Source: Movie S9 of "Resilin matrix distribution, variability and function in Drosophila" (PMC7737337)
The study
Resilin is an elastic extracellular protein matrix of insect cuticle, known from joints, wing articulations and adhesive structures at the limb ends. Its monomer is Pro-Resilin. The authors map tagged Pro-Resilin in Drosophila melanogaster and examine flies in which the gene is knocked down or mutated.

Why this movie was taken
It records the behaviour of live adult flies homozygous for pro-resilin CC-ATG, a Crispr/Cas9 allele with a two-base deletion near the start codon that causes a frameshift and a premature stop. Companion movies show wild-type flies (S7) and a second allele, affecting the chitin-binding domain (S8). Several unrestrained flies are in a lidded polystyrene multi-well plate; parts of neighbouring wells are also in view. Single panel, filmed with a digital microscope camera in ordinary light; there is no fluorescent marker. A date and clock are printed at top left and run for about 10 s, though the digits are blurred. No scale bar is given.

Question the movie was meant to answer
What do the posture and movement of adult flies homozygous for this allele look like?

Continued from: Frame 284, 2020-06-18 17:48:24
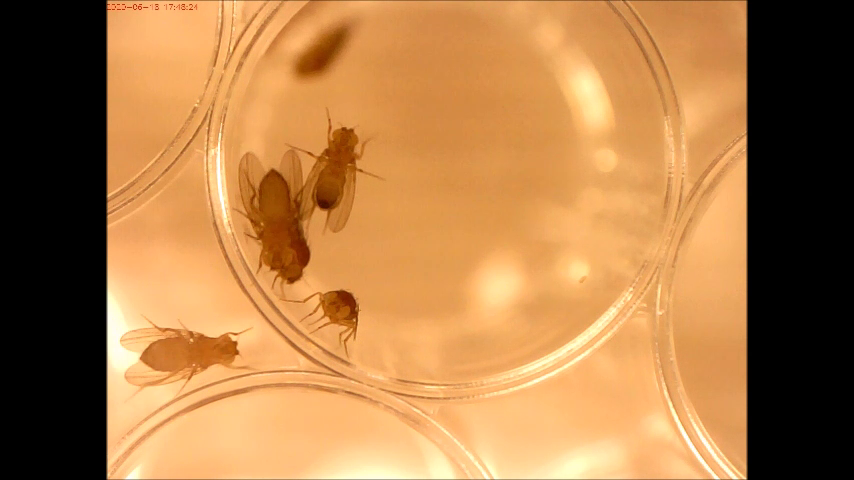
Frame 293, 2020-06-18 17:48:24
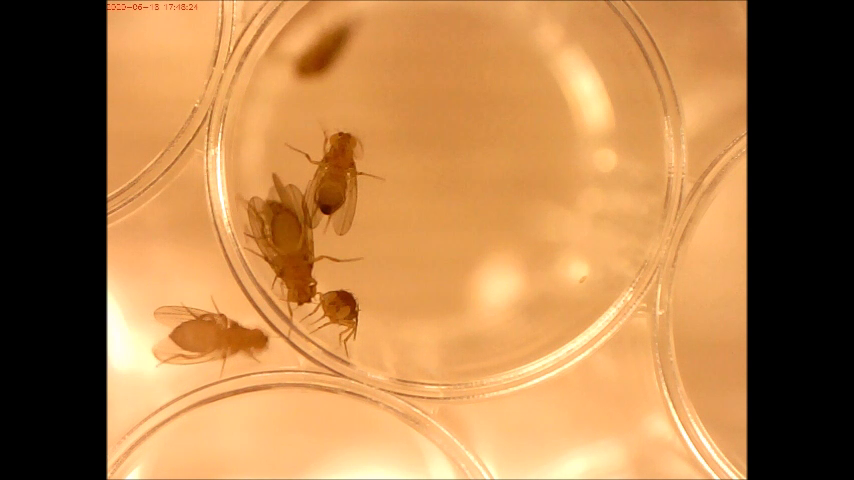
The presumed female carries on past the side-on fly toward the smallest one, so leg joints expected to lack normal Resilin still allow long reaches in a crowd. She advances evenly by about a third of a body length, while a leg swings wide into the open well past the male's wing. The side-on fly's wing, uncovered behind her abdomen, stays put as she moves. That again favours separate depths, although an inactive fly that is touched cannot be excluded.

Her head ends against the smallest fly's legs. Its longest leg is no longer seen extended and is probably hidden beneath her, since its base still points that way; withdrawal on contact is not excluded.

As her leg passes, the male straightens slightly and brings his forelegs to his head, where they blur. This could be grooming or a fresh reach.

The outside fly steps forward about a quarter of a body length and then stops at the central well's rim, where wall touch may be halting it. All three keep their wings parted.

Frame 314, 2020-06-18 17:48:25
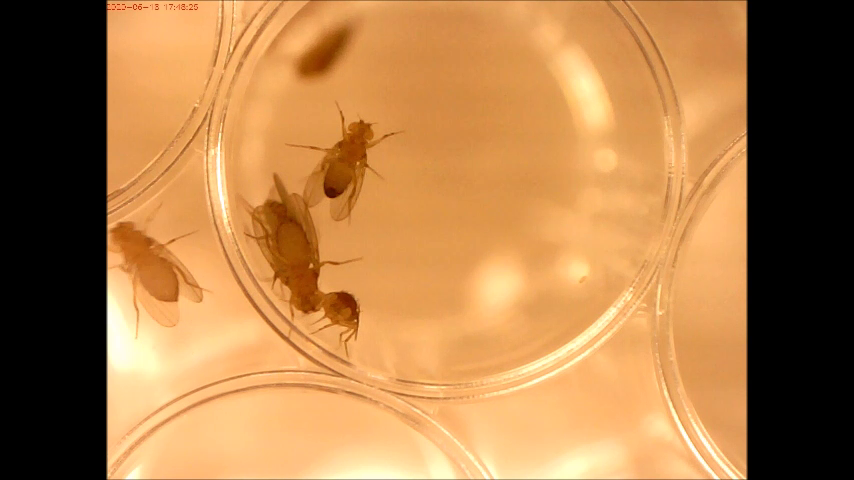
The presumed male probably finishes a grooming bout before walking, so his leg joints allow fine, repeated movements as well as stepping without normal Resilin. His forelegs curve around the eyes, then come together ahead of the head and are held apart, which fits head sweeping followed by leg rubbing. This favours grooming over the fresh reach suggested earlier. At the end of the interval he turns roughly 15 degrees and advances about a quarter of a body length, with legs spread wide.

The outside fly pivots away from the central well's rim, turning in total by well over 90 degrees, then walks off along a curve. This supports wall contact as the cue that stopped and redirected it, probably through leg touch receptors. Its wings stay parted throughout the turn.

The presumed female holds still for about half a second, then edges her head up to and slightly over the smallest fly just as the male leaves. Either could have prompted the other, because both first move between the same two camera pictures. The smallest and side-on flies do not respond visibly.

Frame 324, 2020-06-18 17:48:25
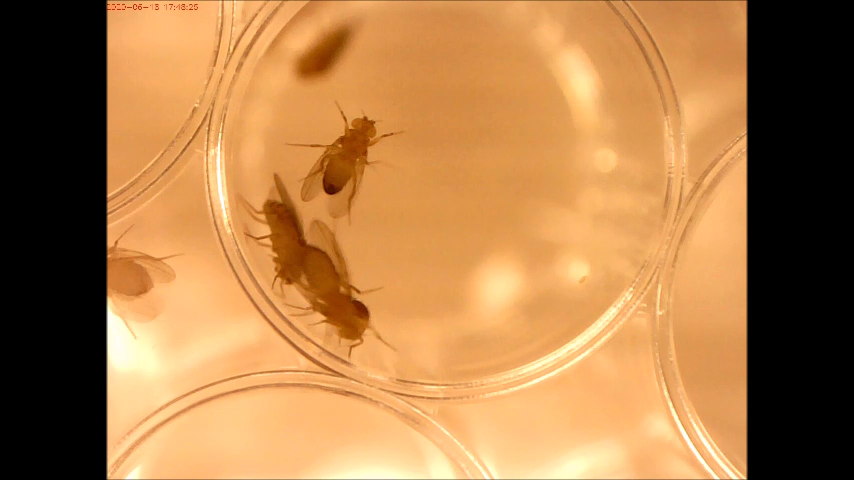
The presumed female resumes walking along the curved wall, so her leg joints again support stepping combined with gradual steering despite the expected lack of normal Resilin. She advances a little under half a body length in about a quarter of a second and turns roughly 15-20 degrees to follow the curve, with a foreleg reaching ahead. This fits wall-following guided by leg touch receptors. Her path also takes her over the smallest fly, whose visible legs stay put, as does the side-on fly she uncovers. Passing both without displacing either strengthens the separate-depth reading.

The male keeps his forelegs planted, but a hind leg moves toward a wing and the wings shift slightly. This may begin wing grooming or be only a leg adjustment, so the wing shift cannot be taken as hinge recoil.

The outside fly continues its curving walk, turning as its head leaves view. The visible wings of all three walkers remain parted to the end, so no fold over the back is seen in any of them.

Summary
Pro-Resilin secreted by epidermal cells normally forms elastic pads in the cuticle. These pads work with muscle to return wing hinges and joints to rest, and probably help tarsal structures conform to surfaces. This allele should remove most or all of it, leaving nerves and muscles not directly targeted. At 17:48:16 the sharp flies stand with legs extended, one holding its wings in a V. From 17:48:19 to 17:48:20 a presumed female turns and walks into the open well, wings parted. At the turn to 17:48:21 her foreleg meets or overlaps that of the V-winged presumed male. He then turns and, by 17:48:22, backs away, probably through touch-driven leg circuits. From 17:48:23 she follows the wall almost without pause, crossing the side-on and smallest flies by 17:48:25, while he probably grooms his head and walks off. A fly outside the well walks and pivots with wings parted. The joints therefore still support stepping, reversing, turning and probably grooming, while no clearly seen walker stacks its wings over the back.

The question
The movie answers well for posture and partly for movement. In posture, the three clearly seen walkers hold both wings parted beside the abdomen, at rest and while moving (17:48:16, :20, :22, :24, :25). Wild-type flies in the companion movie keep theirs stacked over the back, also while walking. This matches the held-down wing posture reported for Pro-Resilin loss, which compromises flight (PMC9539844). The side-on fly's wing is nearly edge-on and cannot be scored. In movement, these flies walk forward and backward and turn without obvious collapse or loss of footing (17:48:20 to :25), at up to about three body lengths per second, so no gross walking defect shows. Subtle gait or grip defects are unresolved, since the camera delivers only about eight new pictures per second. No flight, jump or righting is seen, and two flies barely move.

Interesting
1. The parted posture is stable. Where both tips could be read, they stayed about 0.4 to 0.65 body lengths apart in the female and the male, through turns, contact and retreat, although a single wing's angle can shift (the male's visible wing at 17:48:22). Resilin loss might move the hinge's resting position without stopping steering muscles from moving the wing. Confidence is high for stability over ten seconds, moderate for the link to the allele, low for the mechanism. Test: measure wing angles in awake, anaesthetised and freshly killed mutants, wild types and rescued flies.

2. The female probably moves from the wall on to a transparent surface near the camera (17:48:18 to :20), coming into focus and showing her underside, so the tarsi may retain useful adhesion or rely on claws. The other allele's companion movie is described as showing wall climbing too. Confidence is moderate for grip, low for orientation to gravity. Test: record plate orientation, image footfalls, and measure detachment force on smooth and rough surfaces.

3. The side-on fly shows almost no movement and the end-on, smallest-looking fly makes only small leg movements, even when the female overlaps them. They could be weak or resting; they are most likely on the wall, deeper than her surface, and untouched, with moderate confidence. Test: film from two angles, touch each fly gently, and score activity over hours against controls.

